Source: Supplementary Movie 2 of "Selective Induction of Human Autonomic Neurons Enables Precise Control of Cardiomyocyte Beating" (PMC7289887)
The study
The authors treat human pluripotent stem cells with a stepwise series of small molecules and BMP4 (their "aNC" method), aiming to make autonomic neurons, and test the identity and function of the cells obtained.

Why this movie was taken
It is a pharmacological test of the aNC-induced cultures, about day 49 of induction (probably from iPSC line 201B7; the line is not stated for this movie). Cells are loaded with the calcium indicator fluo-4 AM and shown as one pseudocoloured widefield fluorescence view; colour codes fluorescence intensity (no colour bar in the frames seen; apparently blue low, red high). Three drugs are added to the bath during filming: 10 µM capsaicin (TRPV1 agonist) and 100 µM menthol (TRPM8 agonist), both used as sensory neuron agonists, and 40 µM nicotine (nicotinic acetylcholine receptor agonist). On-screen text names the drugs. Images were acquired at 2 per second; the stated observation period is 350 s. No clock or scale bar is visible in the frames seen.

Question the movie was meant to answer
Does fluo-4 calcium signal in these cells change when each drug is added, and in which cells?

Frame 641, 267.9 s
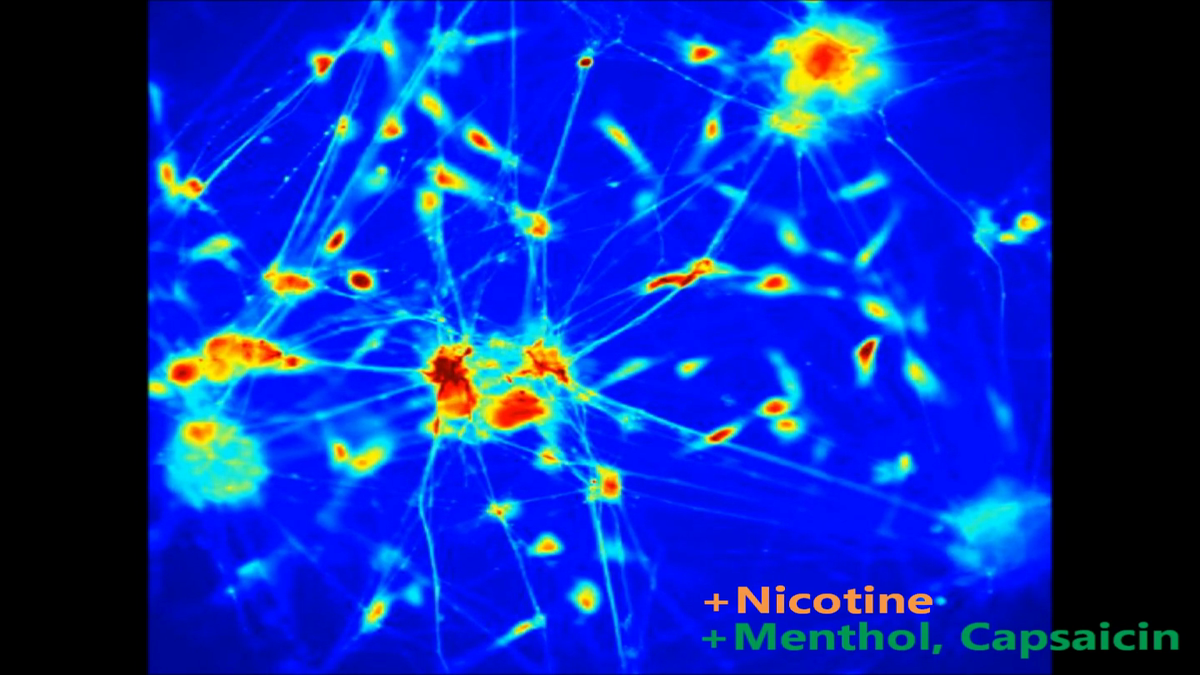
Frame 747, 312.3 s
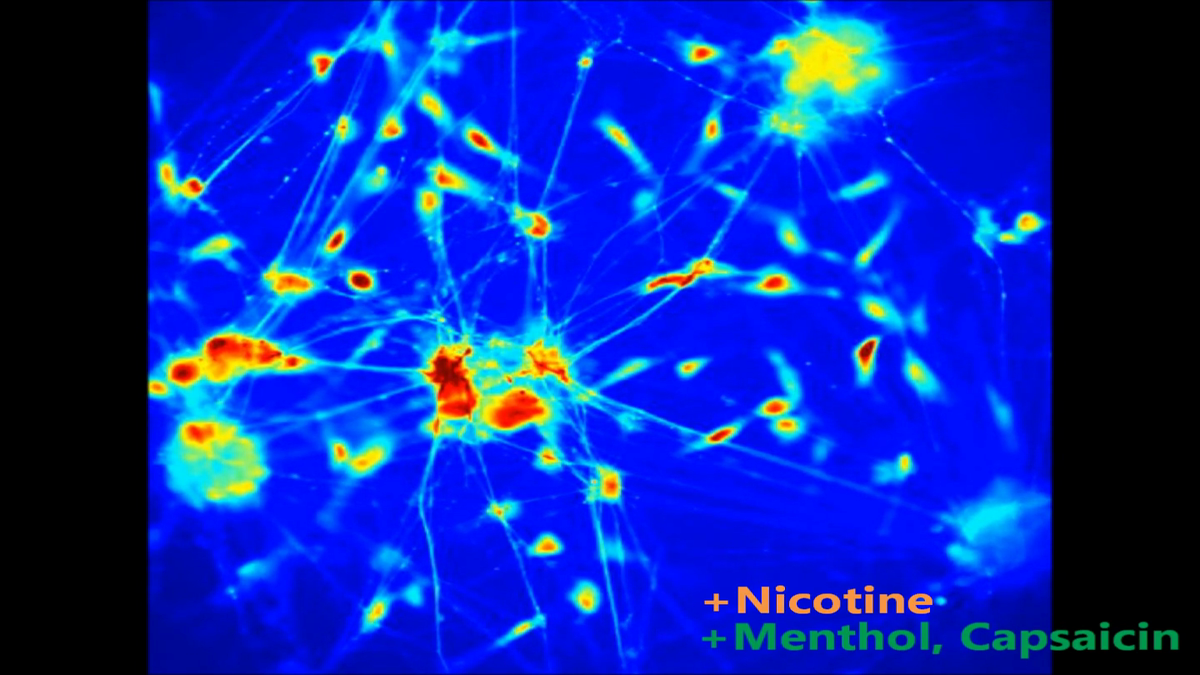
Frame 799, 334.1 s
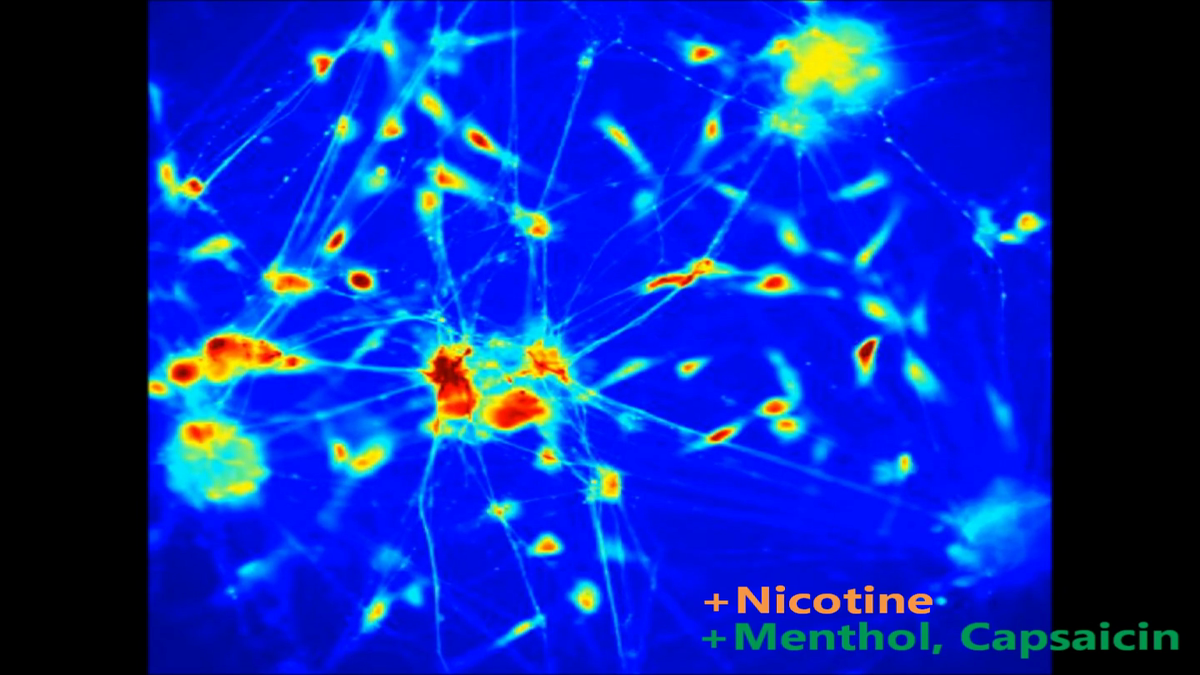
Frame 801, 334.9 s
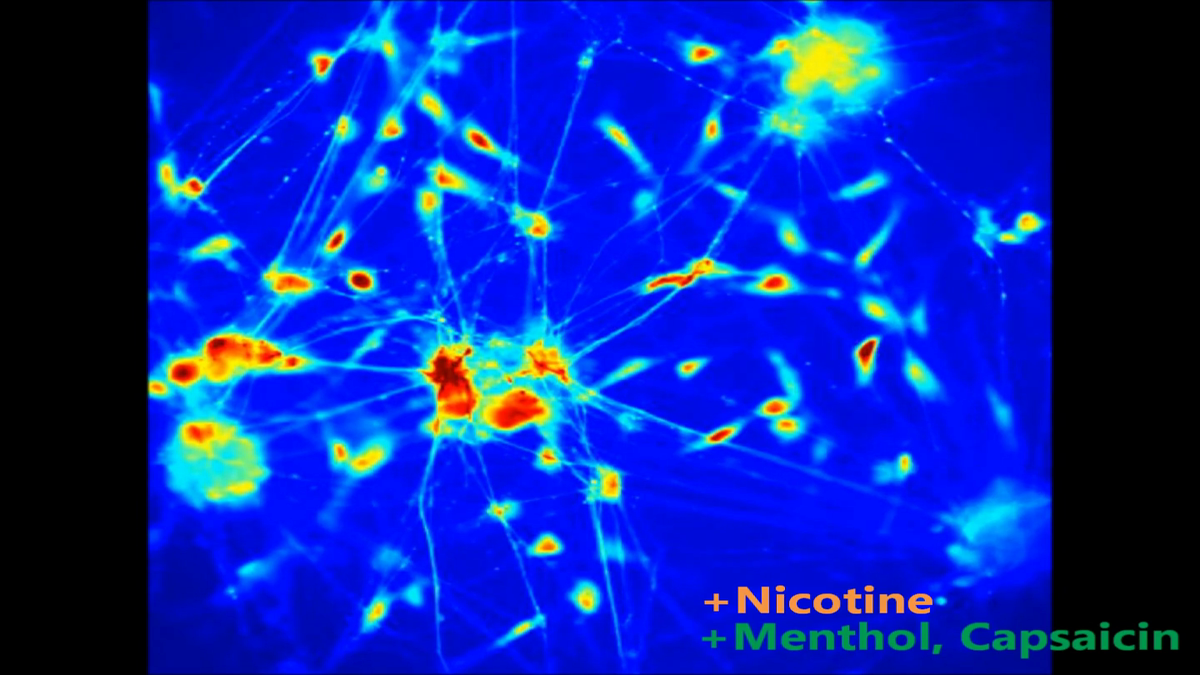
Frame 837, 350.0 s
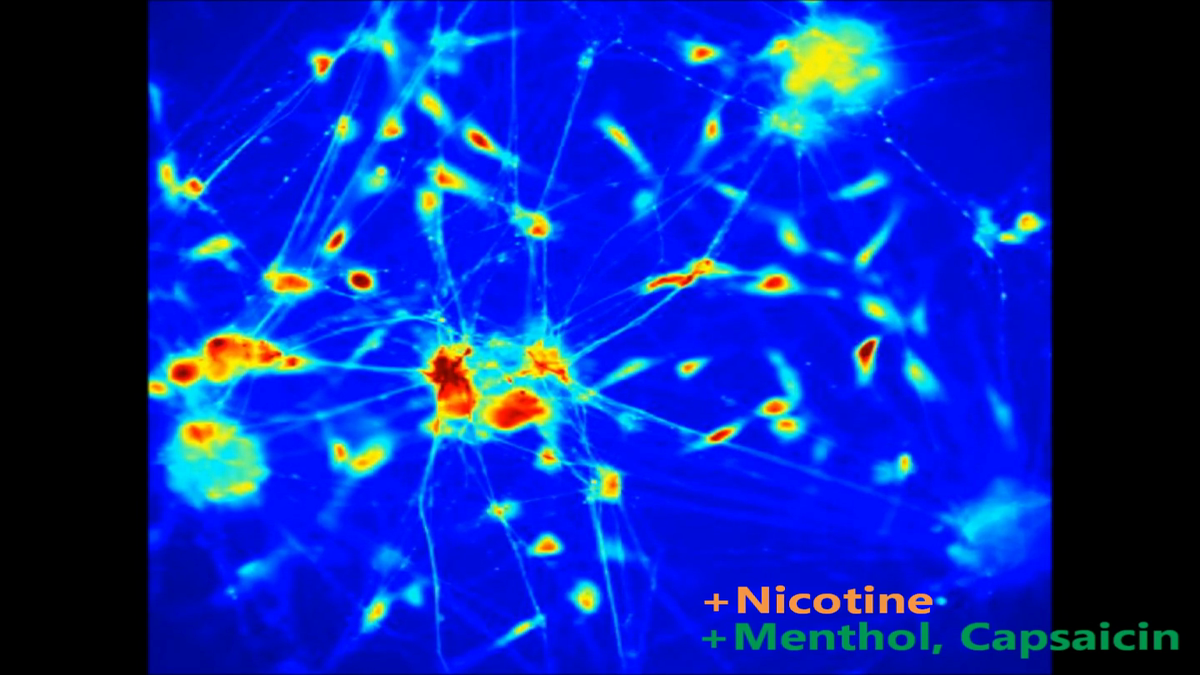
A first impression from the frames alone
A calcium-filled axon turns from smooth to beaded during sustained nicotine exposure, while thick bundles stay continuous. Seen: the fibre lights up as a nearly continuous line at about 220-270 s. From about 280 s to the end it becomes a row of bright spots with dim gaps, and bundles around the central clump remain continuous. Established: varicosities buffer and store calcium differently from the shaft, and prolonged calcium load can cause reversible focal axonal swelling or fragmentation. Inference: either the shaft clears calcium while varicosities hold it, which would expose release sites of an autonomic-type axon, or the axon is swelling under calcium load. The two readings differ greatly for what the nicotine plateau means (physiological or toxic). Bundles could hide beading of individual axons by overlap.

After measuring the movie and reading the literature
One smooth nerve fibre becomes beaded after nicotine
In one thin, stem-cell-derived nerve fibre, the smooth calcium glow that followed nicotine broke up about a minute after the drug was added into a row of fixed beads, some brightening while the stretches between them dimmed; whether the fibre changed shape or only its calcium did, and whether nicotine was the cause, is untested.

The decisive tests are missing: this recording has no volume dye, no nicotine-only bath, no blocker and no washout. What follows is one fibre in one movie.

Before nicotine this thin fibre, running from the upper clump to the right-hand cell group, is not visible. About 17 s after the nicotine label it lights up as a smooth line. From 261 s in its upper stretch and 279 s in its lower stretch the glow breaks into fixed beads with dim gaps. Axial contrast rises from 0.07 to 0.35 above and 0.12 to 0.39 below. The first reader's observation holds.

It is not a focus or display effect. The frame does not move, edges keep their sharpness, and three clean bundles dim without beading. A display step comes later. Other thin fibres differ: one was beaded early and sharpened, one beaded a little more, two hardly changed. So this is not a general property of these axons.

The reader offered clearing of the shaft or swelling. The movie does not decide. Six of ten beads brighten and nine of ten gaps dim. Two beads brighten strongly (raw green 94 to 166 and 77 to 131) while a gap falls from 144 to 31. Most upper bead sites were not special in the smooth phase (correlation 0.36). Clearance alone cannot do this. I therefore lean, at about 45%, to a change of shape that moves cytoplasm into beads.

Several measurements speak against it. Four of ten beads do not brighten. Signal gained in beads is only 22-56% of that lost in gaps. No bead was shown to widen across the fibre, and one narrowed. Lower-stretch sites were partly present early (0.73). These fit a calcium-only pattern, about 35%, with receptor clusters, release sites or organelles holding calcium while the shaft recovers. Nicotine gives fluo-4 hot spots at similar spacing in hippocampal axons, though there they appear during exposure and oscillate. Plain unmasking of existing varicosities takes about 15%.

The trigger is untested. Capsaicin, which can swell sensory axons, and menthol were still present, and light was continuous. No other movie repeats nicotine on these cells. GFP-filled neurites in one 6-OHDA movie turn dotted over hours, a different trigger.

The paper shows one still and five clump traces and mentions swellings only as anatomy in co-culture. Rapid axon beading is known. What is left as new is a smooth phase followed by beads under continued nicotine, in one human autonomic-type fibre.

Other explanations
1) Calcium pattern without shape change: fixed sites (receptor clusters, release sites, mitochondria or ER) keep or gain calcium while the shaft recovers. About 0.35. For: no widening, loss exceeds gain, fixed positions, B sites partly present early, and nicotine fluo-4 hot spots 10-30 um apart in hippocampal axons (PMC3857818). Against: most A sites show no excess in the first minute; steady growth, where those foci appear during exposure and oscillate.
2) Only shaft clearance revealing existing varicosities. About 0.15. Fits the 4 of 10 beads that do not brighten, and fibre D and loop C, beaded early. Against as the whole story: 6 of 10 beads brighten.
3) Focus, drift, display or compression artefact. About 0.02.
4) Other, about 0.03.
TRIGGER, separate and open: capsaicin, menthol, Ringer and continuous illumination were all present. The fibre is invisible before nicotine, so it has no baseline shape.

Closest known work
Nearest: PMC3857818 (opened at passages). Nicotine raises fluo-4 calcium in 1-3 um foci along hippocampal axons, sites 10-30 um apart, matching alpha7 receptor clusters. Same: drug, dye, focal pattern. Left as new: a smooth phase first, then beads arising during continued exposure, in a human autonomic-type culture, in one fibre.
PMC7886671 (opened at passages): review of rapid, partly reversible varicosities in CNS axons after mechanical stress. Same: fast new beads; trigger differs.
PMC4282704 (opened at passages): capsaicin makes swellings in rodent sensory axons. Relevant because capsaicin was in this bath.
PMC11706780 (opened at passages): membrane mechanics and activity shape axon pearls of about 200 nm; it cites pearling of larger axons and beading in degeneration.
PMC3373918 (abstract opening only): calcium and spheroids in oxidative stress.
Two nicotine-specific searches returned no live smooth-to-beaded change in autonomic or stem-cell-derived axons.

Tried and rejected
Focus change or drift; display step (real, at 799-801, after the beads); shaft clearance as the whole story (6 of 10 beads brighten), though it may fit the other 4; beading in every neurite (not seen). Withdrawn from my first draft: that gain and loss are roughly matched and that signal gathers into beads more than it disappears; a check shows loss exceeds gain. Paths E, G and bundle1 crossed cells and were not used. Movie 3 is too coarse as a control.

